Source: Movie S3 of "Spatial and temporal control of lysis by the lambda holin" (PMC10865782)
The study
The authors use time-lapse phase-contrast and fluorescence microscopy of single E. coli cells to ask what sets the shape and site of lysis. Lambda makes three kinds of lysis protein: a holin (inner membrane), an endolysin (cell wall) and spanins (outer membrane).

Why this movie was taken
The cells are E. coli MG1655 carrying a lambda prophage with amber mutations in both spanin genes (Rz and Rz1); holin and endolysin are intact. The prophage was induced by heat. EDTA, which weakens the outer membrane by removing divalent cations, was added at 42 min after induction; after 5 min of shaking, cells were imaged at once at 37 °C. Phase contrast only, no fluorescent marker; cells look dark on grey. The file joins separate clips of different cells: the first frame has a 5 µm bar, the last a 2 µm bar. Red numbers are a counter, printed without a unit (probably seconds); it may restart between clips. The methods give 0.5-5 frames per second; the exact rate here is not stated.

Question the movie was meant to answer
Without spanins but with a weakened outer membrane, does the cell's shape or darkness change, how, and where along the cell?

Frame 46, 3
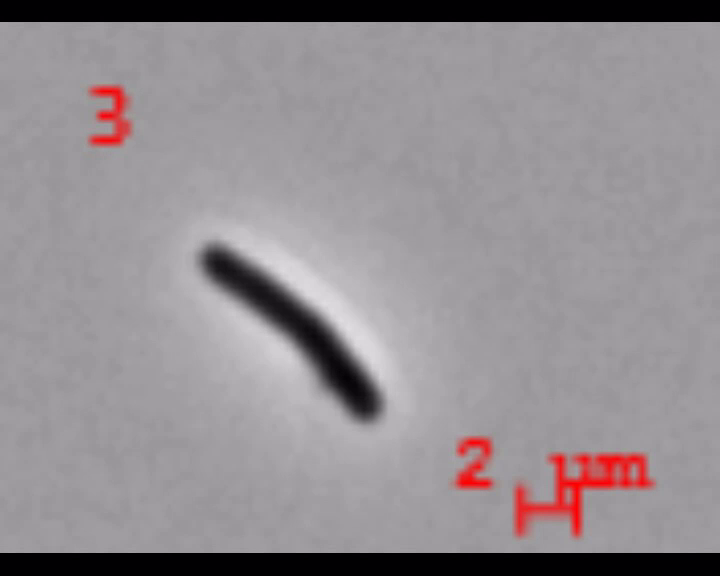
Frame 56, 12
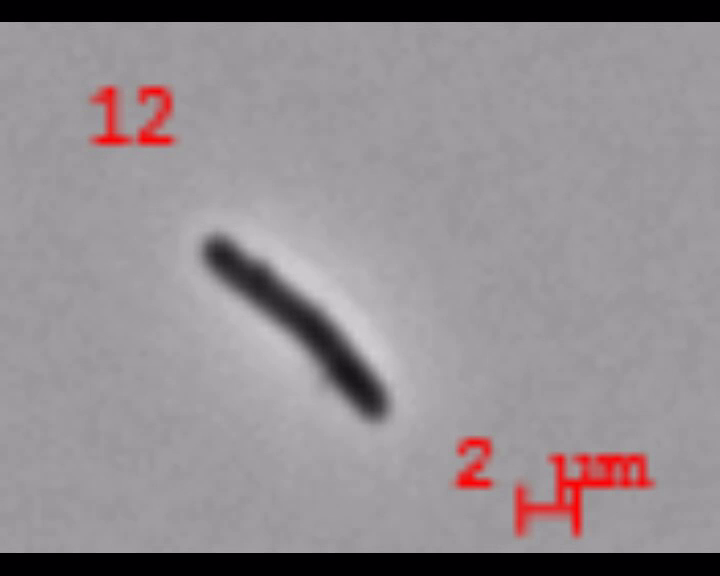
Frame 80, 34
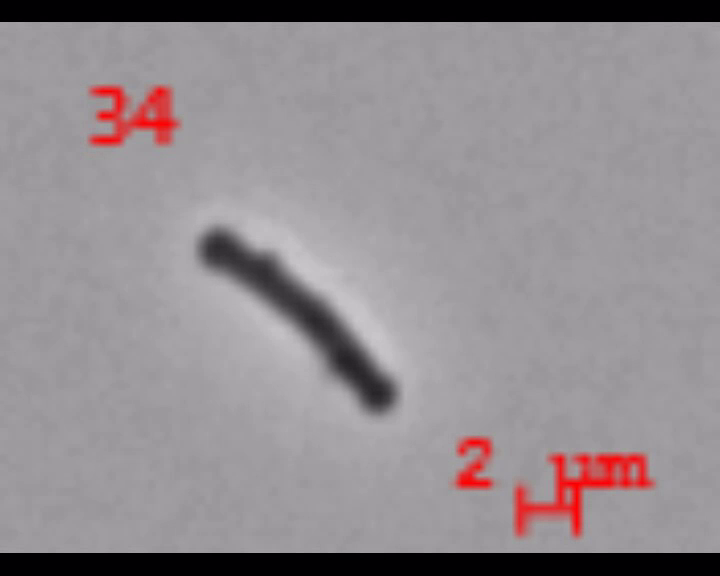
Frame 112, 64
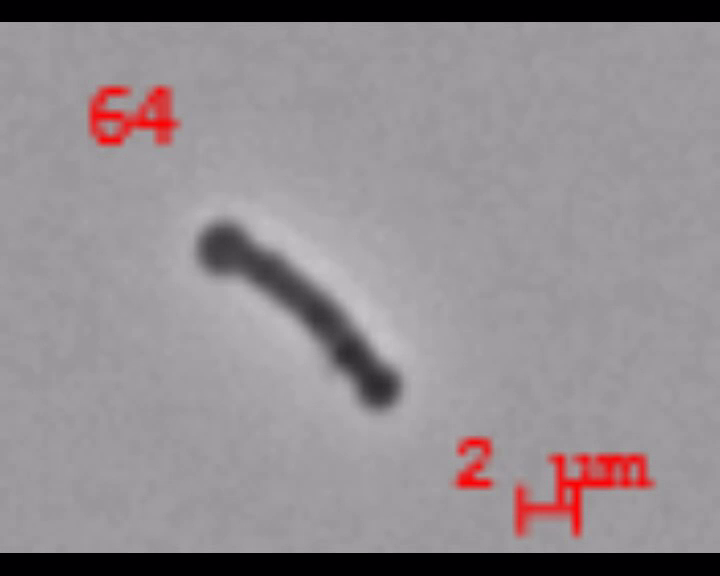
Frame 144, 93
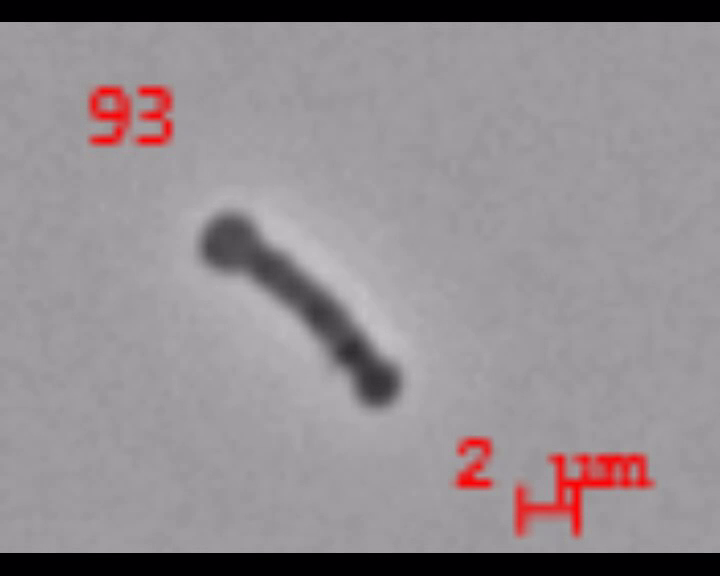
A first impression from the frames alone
Envelope area and volume grow far more than a bilayer can stretch, so membrane must come from a reserve. Seen: the rod keeps its width and end-to-end length while one pole becomes a 2.1 µm sphere and the other a 1.45 µm knob. Simple geometry from the measurements in the notes gives roughly 40% more outline area and about 80% more volume than the starting 7.5 x 1 µm rod. Blur makes these figures approximate. Established: lipid bilayers tear after only a few percent of area strain. Inference: the surface needs added or stored material, such as folded outer membrane, phospholipid filling gaps left by lipopolysaccharide that EDTA stripped, or inner membrane merging into the surface. Swelling on this scale could also explain much of the later paling by dilution, which weakens the notes' leakage reading for the late phase.

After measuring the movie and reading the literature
A dying bacterium gains surface before bursting
One phage-infected, EDTA-treated E. coli cell inflated a sphere at one end and a knob at the other while its rod kept about the same width, so its apparent surface rose by roughly a third; of four cells measured, two gained more than 20% and two gained less, and where the extra membrane came from was not tested.

The decisive tests, labelling each membrane and imaging shape in 3D, cannot be made on this film. What follows concerns apparent surface; its source is untested.

When lambda's endolysin cuts the wall of a spanin-less cell weakened by EDTA, the second cell of this movie keeps its rod and inflates a sphere at one pole and a knob at the other, then pales and bursts. The first reader argued that extra membrane must be supplied.

I traced the outline with three thresholds. Apparent area rose 51% (half-maximum), 32% (25-grey) and 9% (50-grey). Rod width held in the first two; in the third it fell 21%. Simulation shows that paling alone thins the 50-grey outline, but modest real thinning is not excluded. Length rose 9%, so the reader's fixed length is wrong. Could a constant area be re-shaped into this form? That would shrink the apparent body to roughly 0.53-0.64 of its width, which two thresholds rule out. Flattened heads would cut the gain to about 25% (inference). My simulation does not match every reading and my image fits were poor, so I accept only a broad 20-50% for this cell. An opened model uses a yield strain near 10%; stretch alone probably falls short here.

Is it general? Two of four cells measured exceed 20%. The EDTA-free spanin mutant in Movie S1 holds its area at first, then gains 22-30% as a sphere, without paling; flattening under the coverslip is untested. Against: clip 1 of this movie gains 6-7% and bursts, and the EDTA-treated rounding cell of S4 holds its area until late, ending 7-16% up. So only one of three EDTA-treated cells shows a large gain. One EDTA-free cell gaining as much means EDTA's lipid gap-filling is not shown to be needed.

On paling the reader is half right. After clock 34 summed darkness falls about 7% while volume grows 13-75% depending on threshold, as dilution could give. The first drop, 154 to 128 by clock 12, comes with about 4% more volume, so leakage or a focus change is needed.

The paper shows what looks like this cell in Fig 3B, and counts blebs in Table S1, reading them as marks of holin holes. In the parts I read it measures no area or volume. The nearest opened work models beta-lactam bulges with fixed membrane area. What is left as new is one well-followed cell and one supporting cell, not a rule.

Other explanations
1) Threshold/optical artefact as the full explanation: one of three thresholds gives only +9%; head and knob are plainly resolved; about 12%. 2) Flattened heads under the coverslip: head is paler than body, and in simulation both a flattened and a dilute head reproduce that; about 30% that it contributes; cuts the gain to about +25% (inference). 3) Narrowing body paying the whole area: excluded at the size needed in 25-grey and half-max readings; partial narrowing not excluded; about 5% as full explanation. 4) Elastic stretch alone: about 10% for this cell; could cover clip 1, and most of S4. 5) Inner membrane extruded through a torn outer membrane as bleb surface: not excluded, about 25% (a subtype of the best explanation). 6) Relaxing wall: the early +9% length could be loss of wall stiffness; explains only the first part.

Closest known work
Nearest opened: PMC8372035 (passages), beta-lactam bulging of E. coli: same geometry of a membrane bulge on a rod, modelled with two fluid membranes of fixed reference area close to the wall's and a yield strain about 10%. Different trigger; what is left as new is one holin/endolysin cell whose apparent area rises about a third without a thinner or shorter body, which a fixed-area model would not give. PMC10865782 (opened): same movie, blebs counted, area not measured. PMC11612287 (passages): complement-killed E. coli swell 5-10% in diameter. PMC5295617 (passages): spanin mutants end as spheres bounded by intact outer membrane; no area in the passages read. PMC8386018 (search result only, a check, not opened): vesicles from plasmolysed tips; a lead.

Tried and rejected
First phase simulation had the ring sign reversed (bright cells); discarded, redone. Image fitting for absolute sizes unreliable, not relied on. 'Length unchanged' rejected (+9%). 'Burst when the reserve is exhausted' and 'with or without EDTA' as a general rule withdrawn after counting. Summed darkness is only a rough guide. Ten literature searches (titles and abstracts only) found no direct measurement of this area gain.

